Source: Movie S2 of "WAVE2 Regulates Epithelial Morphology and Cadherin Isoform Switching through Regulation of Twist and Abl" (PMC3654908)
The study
The authors use shRNA to deplete WAVE2, a regulator of branched actin and lamellipodia, in MCF10A human mammary epithelial cells, and test what this does to the multicellular structures (acini) that the cells form in 3D culture.

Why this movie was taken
It follows living acini, each grown from a single cell on a bed of growth factor reduced Matrigel. This movie shows the WAVE2-KD1 line (first of two shRNA sequences); companion movies show control cells and the second knockdown line. Single panel, phase contrast, 10x objective, 37°C; there is no fluorescent marker, so grey levels do not report any particular protein. Filming starts at day 4.5 of culture and is said to run to about day 7. The stated interval is 30 min, but 85 frames at that interval cover only about 42 h, not the stated 2.5 days (63 h in the text), so the real interval is uncertain. No clock or scale bar in the frames shown; scale not known.

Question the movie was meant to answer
How do the size and shape of acini made by WAVE2-depleted cells change, if at all, over this period, and by what cellular process?

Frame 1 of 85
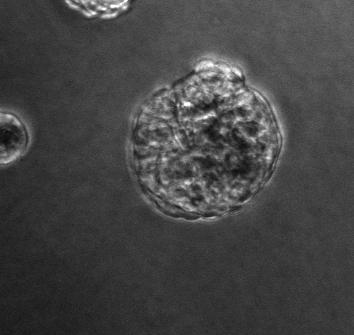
MCF10A mammary epithelial cells seeded singly on Matrigel divide to form clonal acini. In other work, the cells touching matrix assemble a basement membrane and polarise, while inner cells, cut off from matrix survival signals, later die and leave a lumen, usually after about day 6 to 8; proliferation falls as the structure matures. Cadherin junctions and a contractile actin cortex keep the outline round. WAVE2, acting through Arp2/3, builds the branched actin that drives lamellipodia and helps junctions form and spread. Depleting it therefore tests whether the cells still grow into one compact sphere, or change its size and shape by dividing, migrating or merging with other acini.

At day 4.5 this knockdown acinus is already a large, cohesive, multicellular ball: its cells are packed behind a mostly smooth, gently scalloped border, so depletion has not prevented adhesion or rounding. At one pole a group of bright, rounded cells bulges beyond that border, with a notch on either side. It could be a budding lobe, a smaller cluster being absorbed, or loosely attached or dividing cells; one frame cannot decide. No clear lumen is visible, though phase contrast through so thick a structure could hide one. A much smaller round neighbour and a second cluster lie apart, so acini here probably differ in growth, and contact between them remains possible.

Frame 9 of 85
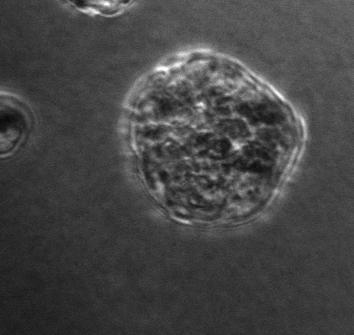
The acinus is absorbing its polar lobe, with no sign of budding. The protruding cells spread into a broad cap, and the notches beside it shallow unevenly until the border is nearly continuous. Cadherin adhesion and cortical tension probably pull these cells into the common surface, so WAVE2 depletion has not blocked this remodelling. As the lobe flattens, a blunt corner grows from another flank, suggesting that cells are pushing or crowding locally against the border.

Inside, the pattern of cells changes from frame to frame, consistent with cells exchanging places or the acinus rotating, as MCF10A acini do in other work. The lobe stays at roughly the same pole while it flattens, which argues against simple rigid spinning in this plane.

The acinus also looks wider, mostly early on, but focus softens then and the small neighbour enlarges too, so division may explain only part of this. The neighbours remain separate: no fusion contributes. No lumen is evident.

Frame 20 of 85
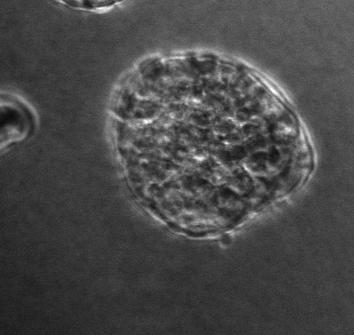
The acinus is enlarging as one cohesive body while its cells keep reshaping its surface. The flank corner seen earlier is gone within a few frames, so it was a passing bulge and not the start of a bud. The border then stays nearly round until, late in the interval, a broader blunt corner pushes out on the same side, with flattened flanks beside it. Crowded or moving cells are probably pressing outward against cortical tension and surrounding matrix, then being pulled back.

The acinus ends up wider, mostly along the axis of the new bulge. Division could supply this growth, but spreading could also widen it, and no mitosis can be followed. Its interior still rearranges between frames, and no lumen is evident.

A small round body, apparently smaller than a cell, appears at the margin and remains attached. It could be a bleb or a fragment shed by a dying cell. The small neighbour loses its round outline too, but stays separate, so fusion still contributes nothing.

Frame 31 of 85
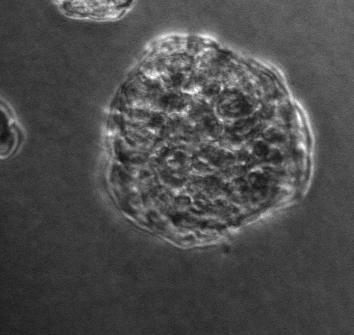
The acinus keeps growing as one body by pushing small groups of cells out and then drawing them into its surface. The earlier flank bulge rounds off within a few frames. A paler cluster then protrudes at one pole and persists for several frames, before flattening into a blunt corner continuous with the border. As it settles, cells near the opposite pole heave up into a broad shoulder with a notch on one side. The acinus ends up mainly longer along the axis through these two poles, so its long axis is not fixed. Division probably adds crowding while cortical tension and cell-cell adhesion smooth each lobe, but no mitosis can be followed.

The interior pattern still changes, with no clear lumen. The small marginal body has come free and stays outside as the border moves, favouring a shed fragment over a bleb. The second cluster comes closer to the acinus, but a gap remains, so there is still no fusion.

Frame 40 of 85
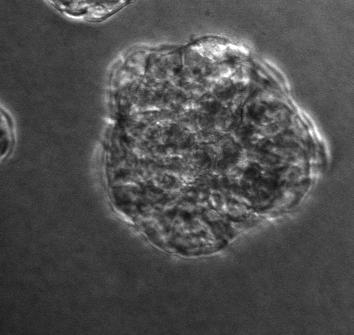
The acinus now carries several lobes at once, where earlier it usually made one bulge and then smoothed it. The shoulder near one pole is absorbed within a few frames and that side briefly becomes a round arc, so cohesion and tension still work. The blunt corner at the opposite pole instead swells into a rounded lobe, with an indentation between it and a persistent flank corner. Then the rounded arc flattens, and very bright cells heave out there just before the end, beside a dark line running inward. That line may be a fold between groups of cells; it is not clearly a lumen.

Groups of cells are probably pushing outward faster than the surface can even out. The bright group could be rounded, dividing, or extruded cells, and single frames cannot separate these. The acinus is modestly wider, so shape changes more than size. The interior keeps rearranging and both neighbours stay separate: this lobing arises without fusion. Attributing it to WAVE2 loss needs the control movie.

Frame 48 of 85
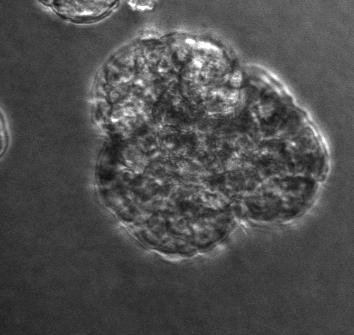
The acinus is partitioning into lobes instead of budding from a round body. The bright polar cells first settle, and the border there becomes almost continuous. Then a dark inward line appears between this group and the neighbouring flank cells and persists until a notch opens where it meets the border, so this line is probably a fold between cell groups. The existing indentation between the flank and lower lobes also deepens, and a third notch forms opposite, leaving three rounded lobes joined through a broad centre.

Overall width hardly changes, so rearrangement, more than growth, drives this phase. Each group is probably rounding up under its own cortical tension while adhesion between groups loosens or the surface buckles inward; groups moving in different directions could also open clefts. The bright texture spreads through the upper lobe, perhaps because it sits at another height, so it need not mean death or mitosis. No lumen is evident, and the neighbours remain separate, so these lobes form without fusion.

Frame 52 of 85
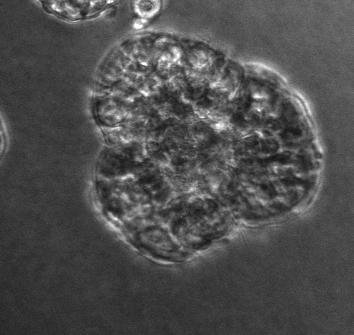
The acinus is holding its three-lobed form while cells rearrange within and between the lobes, and it barely changes in width. The clefts do not simply deepen: the notch between flank and lower lobes becomes shallower as the lower lobe's adjoining edge straightens, and the notch between upper and flank lobes softens, while the opposite notch stays sharp. Adhesion and cortical tension can probably still draw lobes partly together, so the earlier partitioning is not a steady march toward separation.

The flank lobe loses its corner and becomes a smoother arc. Streaks inside it now run roughly perpendicular to the border, which may mean that outer cells are aligning radially, though lateral membranes cannot be identified with confidence. The very bright patch in the upper lobe fades within a frame, favouring a transient height or shape change over a lasting mass of dead cells.

The paler, mottled centre is not a convincing lumen. A bright round body moves into view beside the second cluster from outside the field, so this acinus is not seen to shed it; it could be a dying or a loose live cell. A smaller bright fragment lies between it and the upper lobe, but neither the body nor the second cluster fuses with the acinus.

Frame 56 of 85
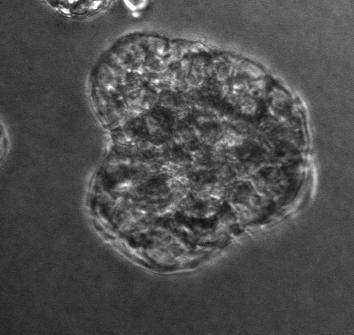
The acinus is joining two of its three lobes while the cleft opposite them opens wider, so it now looks more like a kidney than a trefoil. The notch between upper and flank lobes smooths over within about two frames, but the dark fold beneath it persists and shifts along the flank, with a bright cell group beside it that then settles into a nearly continuous arc. Cells of the upper lobe are probably spreading along the flank, with adhesion and cortical tension evening out the surface. The fold could mark a boundary between groups that has not dissolved.

The opposite cleft becomes a broad indentation and shifts by only a few degrees, while the flank-lower boundary hardly moves. The texture inside shows no net turning, so the moving fold reports local rearrangement of one cell group, not rotation of the whole acinus in this plane.

Width barely changes and projected area rises only about 3%, one of the slowest stretches of growth so far, so remodelling is the main change here. The flank's radial streaks are lost, weakening the suggestion of stable radial alignment. No lumen is evident, and the neighbours remain separate.

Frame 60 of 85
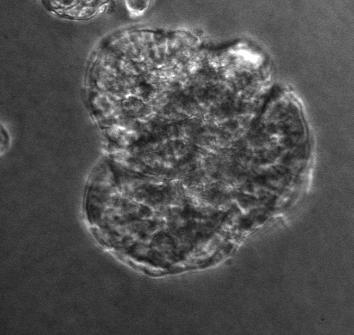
The acinus is splitting up again: the upper-flank join seen in the last interval was temporary. A cell group between the upper and flank lobes rises as a small lobe of its own. A shallow notch appears first on its upper-lobe side, and then a second opens on the other side, where the dark fold met the border. The second deepens into a cleft with a dark line running inward, which supports the fold being a boundary between groups that never dissolved. These cells probably round up under cortical tension while adhesion to their neighbours yields. Their crest turns very bright late on, probably from rounding or height, though division or extrusion is possible.

Opposite, the broad indentation narrows to a sharper cleft as the upper lobe extends toward the lower one. That cleft shifts slightly while the new ones stay nearly in place, so whole-body turning is not supported. Streaks perpendicular to the upper border may be radially aligned cells. Projected area rises by about 5% after a slow stretch, so growth or spreading continues while the lobes rearrange. No lumen is evident and neighbours stay separate.

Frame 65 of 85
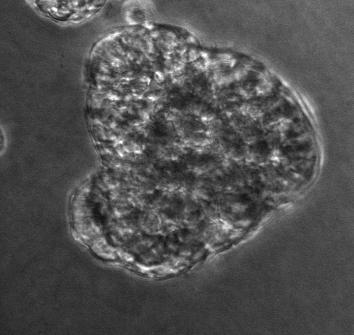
The acinus is reabsorbing the small lobe that had just risen between its upper and flank lobes, but in steps. The deep cleft on the flank side collapses within one frame to a shallow notch. The dark line beneath it fades, returns two frames later and is gone again by the end, when that part of the border has become continuous. The lobe's very bright crest fades and its crown flattens, leaving only a shallow notch beside the upper lobe. Adhesion and cortical tension probably pull the cell groups together, while the returning line suggests that their boundary, or a fold between them, outlasts the surface cleft for a while. The fading crest favours a passing change in shape or height over extrusion.

The flank pushes out into a blunt apex, with streaks again roughly perpendicular to its border, and a pale group of cells bulges from the lower lobe. These opposite protrusions modestly widen the acinus, so spreading may explain this as well as division. The opposite cleft persists, shifting slightly toward the lower lobe.

The bright round body now appears to touch the upper lobe, though it could lie at another depth. It has not been incorporated, and the second cluster stays separate. No lumen is evident.

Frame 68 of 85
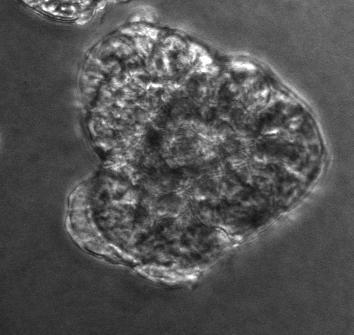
The acinus is remaking its lobes: the notch between upper and flank lobes, which had shallowed, deepens again as cells on both sides round up and brighten over the last two frames. The upper lobe also swells outward on the side away from the flank. Cortical tension within each group is probably outcompeting adhesion between them for now, while the shallow dip between flank and lower lobes straightens out.

The lower lobe's pale bulge becomes a smooth crescent over darker, packed cells, with faint lines across it. It could be a thin layer of spreading cells or a fluid-filled blister. Streaks perpendicular to the border sharpen in the flank and appear in the upper lobe, modestly strengthening the case for radially aligned outer cells.

The round body flattens against the upper lobe, so it may be pressed, overlapped or beginning to merge; the second cluster remains separate. The acinus widens slightly, and a paler central patch is too indistinct to call a lumen.

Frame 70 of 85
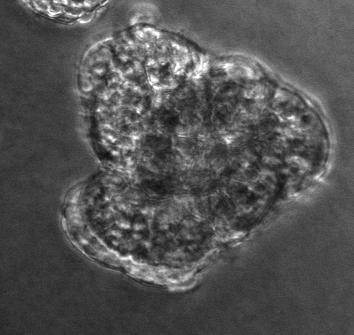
The acinus is subdividing its margin into smaller cell groups while its projected area creeps up by about 2%, so remodelling and slow enlargement run together. A shallow dip opens along the flank's border within one frame, so the cells between it and the existing upper-flank notch again form a low lobe of their own. By the end, a dark curved line sets the flank's apex off from the lower side, whose straight edge becomes stepped. It may be a fold between cell groups, but earlier folds have closed, so it need not last. The upper lobe also gains a slight crease, probably as local tension rounds up each group.

The lower lobe's pale crescent joins the bright patch beside it into one continuous rim with granular texture. This favours a thin layer of spreading cells over a fluid blister, though overlap in depth could look similar.

Radial streaks fade in the upper lobe and flank, so radial alignment is not stable. The round body looks rounder again, weakening the idea of merging. The paler central patch breaks up, arguing against a lumen there.

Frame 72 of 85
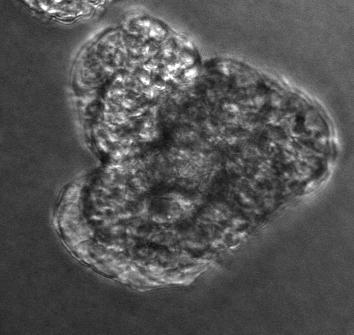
The acinus is separating its upper lobe more clearly from the rest while smoothing the small folds on its flank. The notch between the two sharpens, and the upper lobe's bright, granular cells now meet the darker body along a distinct line running from this notch toward the opposite cleft. These cells probably round up as one group or sit at another height; the line alone does not show that adhesion is lost.

On the flank, the shallow dip fills in, and the dark curved line and stepped edge are gone within a frame, so that fold was transient too. The flank's apex and the upper and lower lobes all push outward, adding about 5% to the projected area in two frames, a faster gain than in the preceding intervals. Division, spreading or both could supply it.

The lower lobe's pale rim broadens and ends in an angular corner, which fits spreading cells better than a blister. The upper lobe's border comes to enclose most of the round body, which now shows as a low bump on the lobe's crest: overlap or incorporation are both possible. The second cluster stays separate. A small ringed patch in the lower lobe is too brief to call a lumen.

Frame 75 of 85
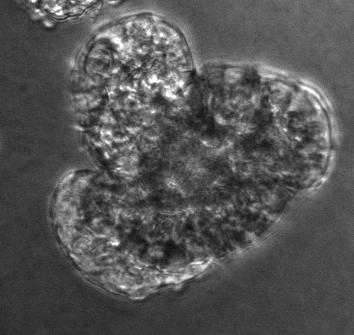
The acinus is deepening some boundaries and dissolving others while it keeps enlarging, with projected area up by about 5% in three frames. A dark band now runs from the upper-flank notch into the body, where cells are probably rounding up on either side of a fold. As the upper and flank lobes grow out around it, the notch is left deeper, so lobe outgrowth as well as local tension could make the cleft. The upper lobe's distinct inner edge blurs nearer the opposite cleft, which weakens my reading of it as one sharply separate group.

Beside the notch, a rounded cell group rises on the flank, then flattens back into the border. The flank's pointed apex becomes a broad arc, and by the last frame a new notch separates it from the lower side, which has become convex. Tension within each group could produce both changes. Streaks perpendicular to the flank border return, so radial alignment is probably intermittent.

The lower rim's angular corner gives way to a small bleb-like bulge, then an uneven edge. The round body's cap is no longer visible; overlap or incorporation remain possible. The second cluster stays separate, and no lumen is evident.

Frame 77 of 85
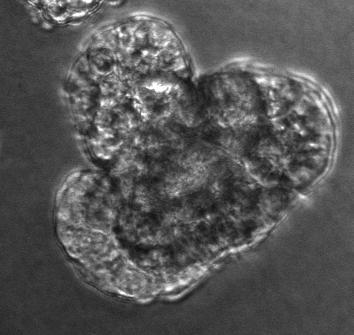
The acinus is marking off its flank lobe from the rest of the body while it goes on enlarging, with projected area up by about 3% in two frames. By the last frame, a thin line runs inward from the notch between flank and lower side toward the dark band below the upper-flank notch, so the two nearly cut across the lobe's base. It could be a fold or an interface between overlapping cell groups; earlier folds vanished quickly, so it need not mean separation.

Beside the upper-flank notch, the cell group that had flattened rises again as a rounded shoulder, probably through renewed local tension or crowding. Flank streaks persist.

The lower side straightens, losing its recent convexity, as a pale rim extends along it from the lower lobe. The lower lobe's small bulge merges into this edge, which fits spreading cells. A ringed, round profile persists in the upper lobe; it could be a rounded cell, a vacuole or the overrun round body. No convincing lumen appears, and the second cluster remains separate.

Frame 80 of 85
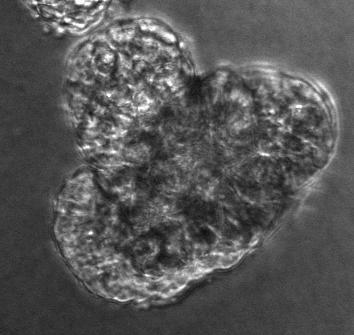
The acinus is reconnecting its flank lobe to the body. The thin line across the lobe's base is gone within a frame, so it was another transient fold or overlap. The flank–lower notch then fills in until that side is almost straight. Short strands project from this site into the gel; they could be matrix pulled by the cells, or thin cell processes.

At the upper-flank notch, the dark band shrinks to a compact patch as the shoulder flattens, leaving a small bump, so cell groups are probably pressing together again under adhesion and tension. The opposite cleft also narrows as the upper and lower lobes meet, although a dark line remains inside. Meanwhile the pale rim thickens and advances along the lower side toward the flank, strengthening the case for spreading cells. Overall width hardly changes.

The upper lobe's ringed profile reappears with a bright core, probably a rounded cell or engulfed body. The second cluster nears the upper lobe, but fusion is not shown, and no lumen is evident.

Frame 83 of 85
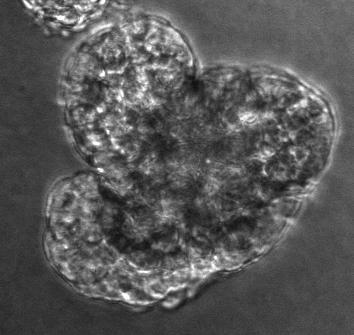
The acinus is filling in its lower side while redrawing the boundary beside the flank. The nearly straight border there swells gently outward, as pale cells come to line it up to the site of the strands. By the last frame a line runs inward from that site, between these cells and the flank lobe. The advancing rim has probably met the flank cells without merging with them, which fits spreading better than simple fold closure, though a change in depth could contribute.

At the upper-flank notch, the dark band lengthens inward and then shortens within a frame, so that fold is still flexing, and the adjoining bump flattens. The opposite cleft reopens as the lower lobe pushes outward, so its narrowing was temporary. The advancing lower side and lower lobe help raise projected area by about 6% in three frames, so the acinus is still enlarging this late.

A bleb-like bulge returns on the lower rim, while the flank's streaks give way to granular texture. The upper lobe's ringed profile loses its bright core, making its identity less certain. No lumen or fusion is evident.

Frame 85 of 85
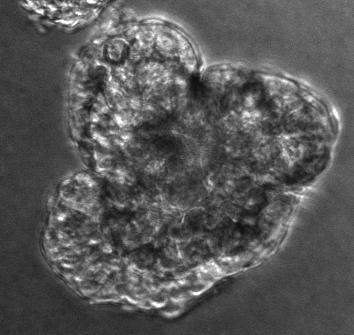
The acinus ends the movie still cohesive and still remodelling. The upper lobe draws in its outer side, losing its smooth arc, while a dark band separates a pale rim of cells from those inside; tension or local spreading could produce this, as could a change in depth. Its retreat opens the opposite cleft into a wider notch. The flank sharpens to an apex and regains its streaks, and the lower rim's bulge becomes an angular corner, with little change in overall width. The line between flank and lower-side cells persists, so this boundary outlasts several earlier folds.

The upper lobe's ringed profile sharpens again, favouring a real rounded cell, vacuole or engulfed body. Pale material lies between this lobe and the second cluster, but fusion is not shown.

Over the whole movie, this knockdown acinus enlarges about threefold in projected area and turns from nearly round to lobed, without visible fusion or lumen. Continued division probably supplies the growth and collective rearrangement the shape. In the control movie, two acini stay round, stop enlarging by mid-movie and become internally still, while the second knockdown line also keeps enlarging and bulging. The difference fits WAVE2 loss, though so few acini cannot prove it.

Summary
This acinus behaves as a cohesive tissue whose cells keep rearranging and which never stops enlarging. Times below run from day 4.5: 30 min per frame, or about 45 min if filming lasted 63 h. At frame 1 it is a round ball with one protruding cell group, which it absorbs by frame 9 (4–6 h). Until about frame 31 (15–23 h) it enlarges, pushing out bulges and drawing them back. From frame 40 (20–29 h) it carries several lobes, and by frame 48 (24–35 h) it has three. Small folds then open and close, but the three main clefts stay at nearly the same positions around the body. The one opposite the flank never closes and roughly doubles in depth; the upper–flank one stays shallow and reversible until about frame 65, then deep from about frame 71 (35–53 h). The whole acinus does not visibly turn in this plane. A rim of cells spreads along the lower side from about frame 63.

Width nearly doubles and projected area rises about 3.2-fold by frame 85 (42–63 h). Growth slows around frames 48–56, then resumes: area rises by about 20% between frames 65 and 77. No lumen or fusion with a neighbouring acinus is evident; inner-cell caspase-3 activation, absent at day 6 and present at day 12 in other MCF-10A cultures (PMC2666639), may simply come later.

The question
The knockdown acinus becomes large and multilobed (frames 1, 40, 65, 75, 85). In the control movie, two acini grow only about 1.2- and 1.6-fold in area, level off by mid-movie and stay round and separate. Their interior pattern becomes almost fixed late on, while that of the knockdown acinus keeps changing. The second knockdown line also keeps enlarging and grows side bulges. Continued growth and motility, with lobing, therefore go with WAVE2 depletion in both lines, although so few acini, already larger at the start, cannot prove cause.

Lobing arises within one body: cell groups bulge and clefts between them are kept or reversed. Neighbouring acini do not visibly fuse with it, so fusion does not explain its size, although one small round body may be incorporated. Collective rearrangement is the best-supported process for shape. Continued division, where control acini have stopped enlarging, is the likeliest source of growth: MCF10A cells in 3D gels double in about 0.9–1.1 days (PMC3972096), fast enough to supply it. Flattening could contribute, and no mitosis could be followed.

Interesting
1. Main clefts recur or persist at fixed sites while small folds come and go. Matrix deposited in a cleft, sustained local tension, or lobes simply growing out around a fixed point might stabilise them. Persistence is clear; the cause is a guess. Image laminin, E-cadherin and myosin live, and inhibit myosin or division after clefts form.

2. Pale cells appear to spread along the lower rim (frames 63–85) in the WAVE2-KD line. Residual WAVE2, other Arp2/3 activators, formins or blebbing could drive this. I am moderately sure they spread, though depth changes could mimic it. Use confocal imaging of labelled actin, measure remaining WAVE2, and inhibit Arp2/3 or formins.

3. A round body enters the field near frame 48, touches the upper lobe at frame 65 and is lost from view by frame 73; a ringed profile lies inside that lobe at frames 75 and 85. It could be an engulfed cell, a vacuole or an overlying body. A similar ringed profile is already inside the lobe at frame 71, while the body is still outside, so confidence is low that they are the same object. Track mixed-colour cells in 3D with death and lysosome markers.

